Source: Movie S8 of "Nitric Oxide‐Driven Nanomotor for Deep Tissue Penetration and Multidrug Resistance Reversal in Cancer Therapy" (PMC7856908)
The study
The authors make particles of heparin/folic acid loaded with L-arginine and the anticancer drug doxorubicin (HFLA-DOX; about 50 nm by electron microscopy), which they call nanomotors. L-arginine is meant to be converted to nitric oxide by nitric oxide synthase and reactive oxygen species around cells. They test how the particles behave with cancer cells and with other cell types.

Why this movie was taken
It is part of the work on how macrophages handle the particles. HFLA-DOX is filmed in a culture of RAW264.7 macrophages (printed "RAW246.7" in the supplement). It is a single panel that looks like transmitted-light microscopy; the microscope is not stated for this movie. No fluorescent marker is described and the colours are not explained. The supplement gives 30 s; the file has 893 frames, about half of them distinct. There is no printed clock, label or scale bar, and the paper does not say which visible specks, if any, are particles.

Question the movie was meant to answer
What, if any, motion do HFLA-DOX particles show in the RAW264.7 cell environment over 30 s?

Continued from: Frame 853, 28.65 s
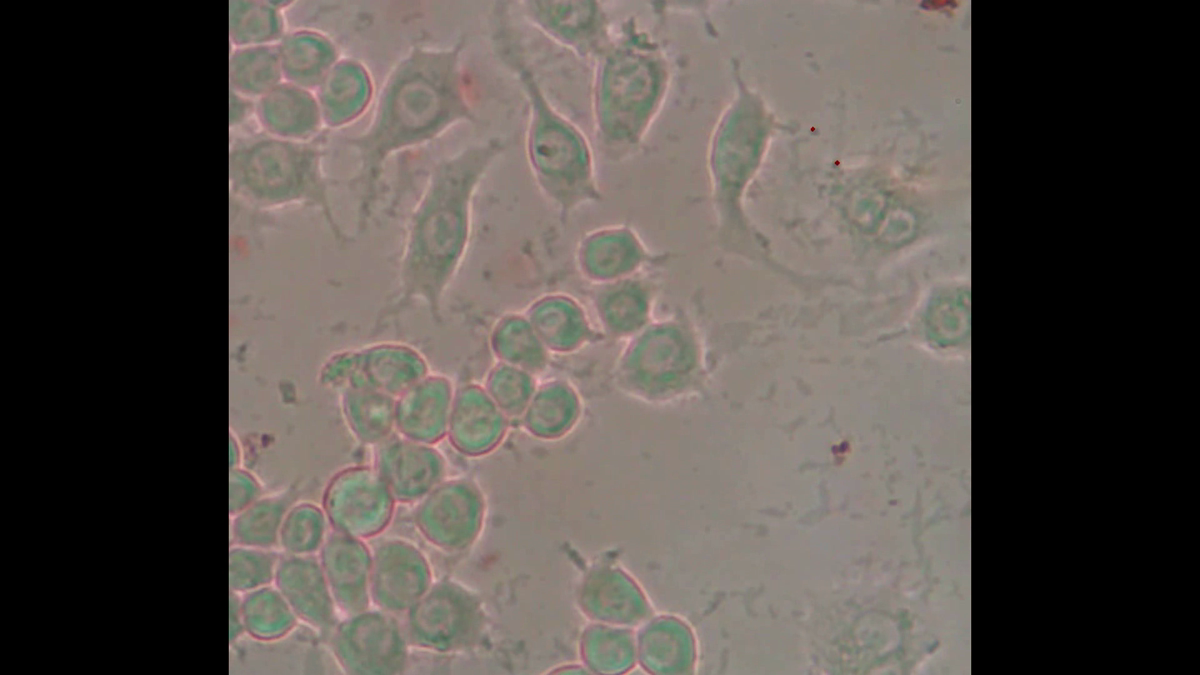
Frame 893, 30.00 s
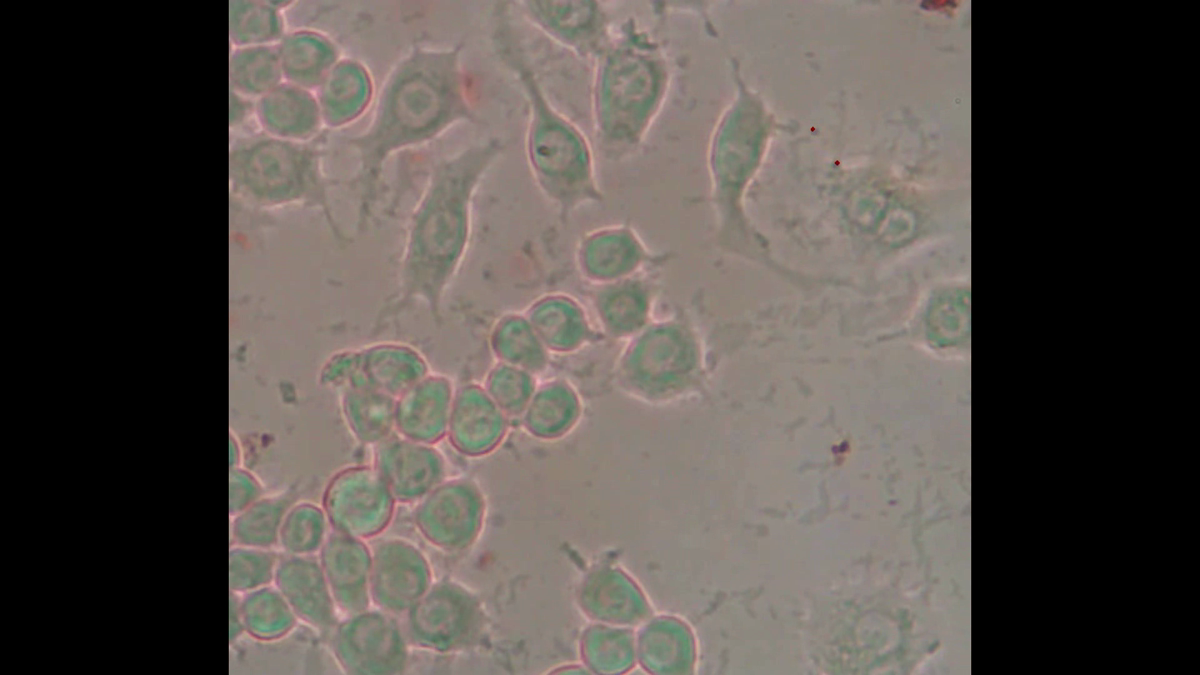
The suspended bodies continue to drift past the macrophages to the end. Over these 1.35 s the patch by the many-cornered cell edges about half a micrometre farther outward, and others shift by up to 1 to 2 µm, still toward the emptier side of the culture, while the body against the large lower cluster moves little. Single steps this short are within Brownian range, but over the whole movie the patches travel about 13 to 29 µm in broadly one direction, when diffusion would typically carry a micrometre-sized body about 7 µm. That is transport by the liquid.

The two-lobed clump and the tracked specks stay in place. The macrophages finish with their contacts, long processes and lumpy margin largely unchanged; only fine projections have reorganised. No engulfment is visible, though in other work even rapid antibody-driven cup formation takes 2 to 3 minutes (PMC7948798).

Overall, visible material is either held or carried, with no sustained self-propulsion. The tracked specks are presumably HFLA-DOX aggregates, but the movie does not identify them, and neither nitric oxide nor single 50 nm particles is tested.

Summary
RAW264.7 macrophages sample and capture particles through actin-driven protrusion. Inducible nitric oxide synthase, known from other work, could convert L-arginine from HFLA-DOX to nitric oxide, but it is normally absent from resting macrophages until they are stimulated (PMC2365621). Oxidants near the cells might also act; neither is measured here.

Over 30 s, rounded clustered cells and flatter, spindle-shaped cells keep their contacts, bodies and long processes, and no engulfment is visible. Fine projections do change. One spread cell's two fingers merge by about 9 s, and it later pushes out a side arm. A cell of the small lower cluster lays one upright projection down toward its edge, mostly between 5.6 and 20 s.

Material outside the cells is either held or carried. The two specks beside a spindle cell stay fixed. The two-lobed clump in the cell-free area rocks by about 0.4 µm, settles by about 9 s and then stays within about 0.1 µm. Blurred bodies above the cells drift together toward the emptier side of the culture for nearly the whole movie, at about 0.5 to 1.1 µm/s. One body at the field corner leaves the other way at 18 to 22 s.

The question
For the tracked objects the answer is no detectable travel. The two fixed specks carry tracking marks that accumulate their path, and each mark stays a dot, so the recorded excursion is no more than about half a micrometre. The same kind of mark grows into a winding path longer than a cell is wide in the MCF-7/ADR movie (Movie S7). The supplement reads this as particles that cannot move among macrophages. The movie shows only that these specks do not move; attachment to the dish or to cell processes would explain that without any lack of nitric oxide. The medium does move: eight blurred bodies travel about 13 to 29 µm in broadly one direction, against about 7 µm expected from diffusion, so flow rather than self-propulsion carries them. A blurred body also drifts in the MCF-7/ADR movie with a nitric oxide synthase inhibitor (Movie S3). Distances are estimated from cell size. Single 50 nm particles are unresolved, the specks' content is not identified, and no particle-free or inhibitor-treated macrophages are shown.

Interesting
1. Loose bodies drift past specks that stay still. The specks are therefore probably stuck, with high confidence, so comparing them with a freely moving particle in another culture mixes adhesion with propulsion. Tracking only unattached labelled particles, with the flow subtracted, would separate the two.

2. The spread cell's fingers merge and the lower cell's projection leans over while most neighbours stay quiet. The changes are clear; the cause is a guess, either actin remodelling or bending by the flow. The projection leans partly downstream, which fits flow. Imaging labelled actin with the medium still, and with an actin inhibitor, would test it.

3. The flat cell beside the fixed specks holds two round, rimmed profiles throughout, each with darker material at its centre, as a nucleolus would appear. Two nuclei, from failed division or fusion, seem most likely, with moderate confidence; overlapping cells or vacuoles are alternatives. DNA and membrane stains would decide.

